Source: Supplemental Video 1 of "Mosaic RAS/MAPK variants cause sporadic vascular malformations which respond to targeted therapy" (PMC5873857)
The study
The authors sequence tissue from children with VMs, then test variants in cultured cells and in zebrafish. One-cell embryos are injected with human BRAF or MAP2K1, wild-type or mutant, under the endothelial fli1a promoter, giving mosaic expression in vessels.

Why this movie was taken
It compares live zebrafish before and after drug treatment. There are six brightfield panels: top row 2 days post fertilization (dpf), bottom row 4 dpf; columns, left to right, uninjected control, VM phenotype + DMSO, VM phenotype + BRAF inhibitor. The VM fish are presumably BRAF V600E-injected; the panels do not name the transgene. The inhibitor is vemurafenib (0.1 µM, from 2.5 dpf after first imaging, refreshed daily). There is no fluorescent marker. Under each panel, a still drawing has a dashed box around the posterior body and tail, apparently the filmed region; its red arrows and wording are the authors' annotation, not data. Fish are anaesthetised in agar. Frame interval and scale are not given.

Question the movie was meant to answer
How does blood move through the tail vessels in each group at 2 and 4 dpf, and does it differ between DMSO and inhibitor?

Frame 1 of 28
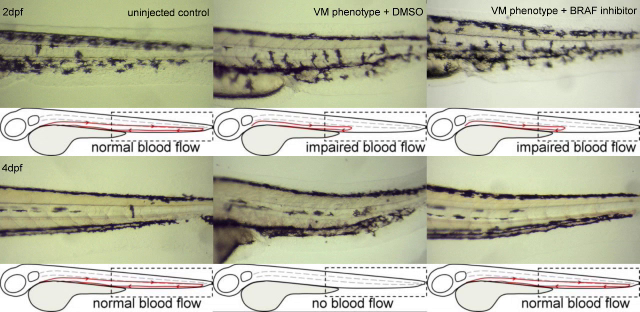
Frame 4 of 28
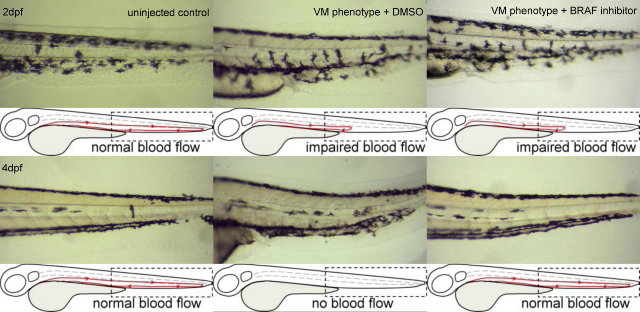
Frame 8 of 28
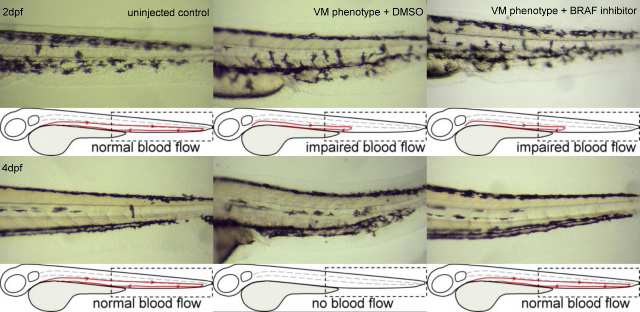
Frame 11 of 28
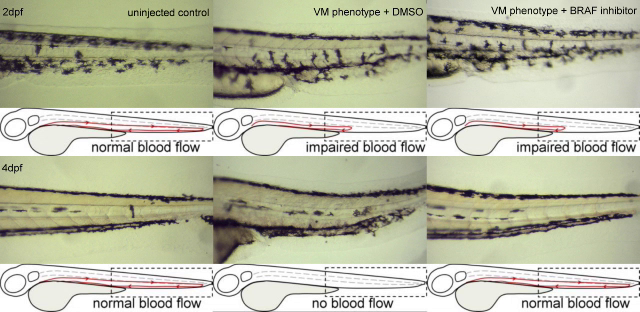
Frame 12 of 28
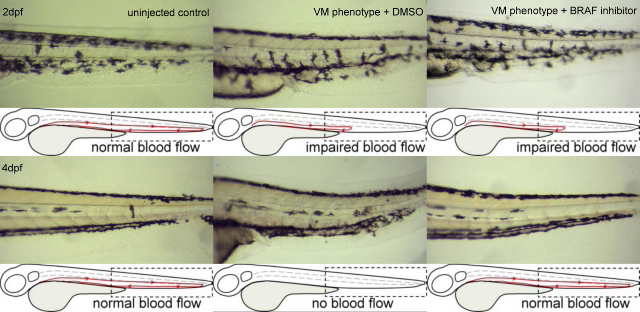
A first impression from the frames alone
Distal tail goes from no visible red cells to a full loop after inhibition. Seen: at 2 dpf the rear 60% or so of the filmed tail shows only fixed pigment. At 4 dpf red cells run to near the tail tip, return in the ventral vein and pass along intersegmental vessels. Inference: because treatment began after the defect was present, this looks like reversal and not only prevention. Distal vessels may have kept a lumen that refilled once a bypass lost its advantage, or may have been rebuilt. The clips cannot separate these, and spontaneous recovery in one fish is not excluded.

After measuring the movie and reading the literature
Blood returns to tail after BRAF inhibitor
In one pair of panels, a zebrafish tail with blood moving only near its base at day 2 is followed, after drug treatment, by a full loop of blood to the tail tip at day 4; the paper itself reports this, and many untreated fish recovered too, so one pair cannot show that the drug was the cause.

This finding rests on 1 inhibitor panel pair. Three tests it needs cannot be run on the movie: that both panels are the same fish, that an untreated fish with equal starting flow fares worse, and whether the distal vessels were open at 2 dpf. Cause and mechanism are therefore untested.

What is seen is firm. At 2 dpf, rapid brightness change from moving blood ends at x=81 of 211, and none lies beyond x=90 at 5 of 5 cut-offs. At 4 dpf it runs to x=207, with aorta, ventral vein and intersegmental vessels. Vein texture moves headward and aortic texture tailward, slowing towards the tip. The silent region was tested with added flow. A fast aorta-like pattern at half strength was recovered, and a slow one at full strength in 10 of 10 rows and half strength in 7 of 10. Against this, a weak fluctuation above background remains there, only loosely tied to pigment edges, and quarter-strength or vein-like patterns would be missed. The claim is 'no visible flow', not 'no flow'.

Calling this reversal is reasonable if the panels are one fish, since treatment began after initial imaging of established lesions. Whether blood was shunted or obstructed is open: the paper's Figure 5C shows blood pooled in the plexus. Part of the gain is growth, since control intersegmental flow also appears between 2 and 4 dpf, although the noisy control panel could hide it. The main loop is not growth; the control has it at 2 dpf.

Spontaneous recovery is the serious rival. By my reading of Figure 5F, about 42% of 31 DMSO fish and 70% of 19 treated fish regained flow. That favours a drug effect in the group, though taken as fish counts Fisher p runs from 0.02 to 0.15. It also means over half the recoveries under drug might have happened anyway. I give 0.4 that the drug caused this one. The filmed DMSO fish is a poor match: its flow began further back, and its 'no blood flow' panel still has cells creeping tailward.

The finding is the paper's own headline and cites this video; 'almost all' in its text exceeds its bar. Supplementary Figure S1 adds no flow data. The nearest other paper opened shows trametinib shrinking established RIT1 tail lesions. Real, ordinary, already reported; whether the vessels stayed open or regrew remains unanswered.

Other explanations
1. Spontaneous recovery in this fish (about 0.45). For: about 42% of 31 DMSO fish regained flow; the text concedes that a minority improve spontaneously. Against: the rate is higher with drug. 1 pair cannot decide.
2. The panels are not the same fish (about 0.15). For: no identity mark, different field. Against: matched before-and-after pairs and imaging before treatment are described.
3. Normal maturation adds part of the change (ISV element about 0.6; main loop under 0.05). For: control ISVs give no fast signal at 2 dpf and do at 4 dpf. Against: the control loop is already full at 2 dpf (x=184), the 2 dpf control panel is noisier so its ISVs could be missed, and 2 dpf DMSO shows faint ISV signal.
4. Distal flow present but unseen at 2 dpf (about 0.1). For: residual above background with only weak edge link. Against: spikes of fast and slow flow were recovered at half to full strength.
5. Lesion works by shunting or by obstruction and pooling: cannot tell. Lumen kept open or vessel rebuilt: cannot tell.

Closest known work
Nearest: PMC5873857 (source, opened): same experiment and claim, with group data. Nothing is left as new in the main finding.
PMC11564399 (opened): mosaic endothelial RIT1 variants give tail aorta-vein fusions at 2 dpf; trametinib from 48 hpf shrinks established lesions to 83.4%, against growth to 117.5% in DMSO. Same: reversal after onset, tail, RAS-MAPK. Differs: gene, drug, readout (area, not distal flow).
PMC11646853 (passage opened): review stating that MEK inhibition in zebrafish prevented and regressed KRAS lesions in 2020; the primary paper was not found by search.
PMC8175082 (passages opened): mosaic ccm2 loss gives caudal plexus lesions with sluggish flow from pillars. Same site, obstruction as the cause; no drug reversal in passages read.
PMC8971683 (abstract opening only): tail loop restored after amputation.

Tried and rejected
- Motion map from frame differences: false positives at pigment and from focus wobble; replaced by the fast residual, whose extent held over 5 of 5 cut-offs for the inhibitor panels.
- Pigment edges as the full explanation of the distal residual at 2 dpf: not supported (rho 0.15).
- Lag-1 correlation for slow flow: insensitive; replaced by lag 8.
- Looped or repeated clips: none found.
- ISV peak counting at 2 dpf: picks up pigment, not used.
- DMSO fish as a matched control: rejected, flow to x=124 fast and about 175 slow, against 81.
- DMSO 4 dpf creeping motion as tissue drift: rejected by the parallel line.
- My earlier 0.6 for a drug effect in this fish: lowered to 0.4, because spontaneous recovery is so common in Fig 5F.

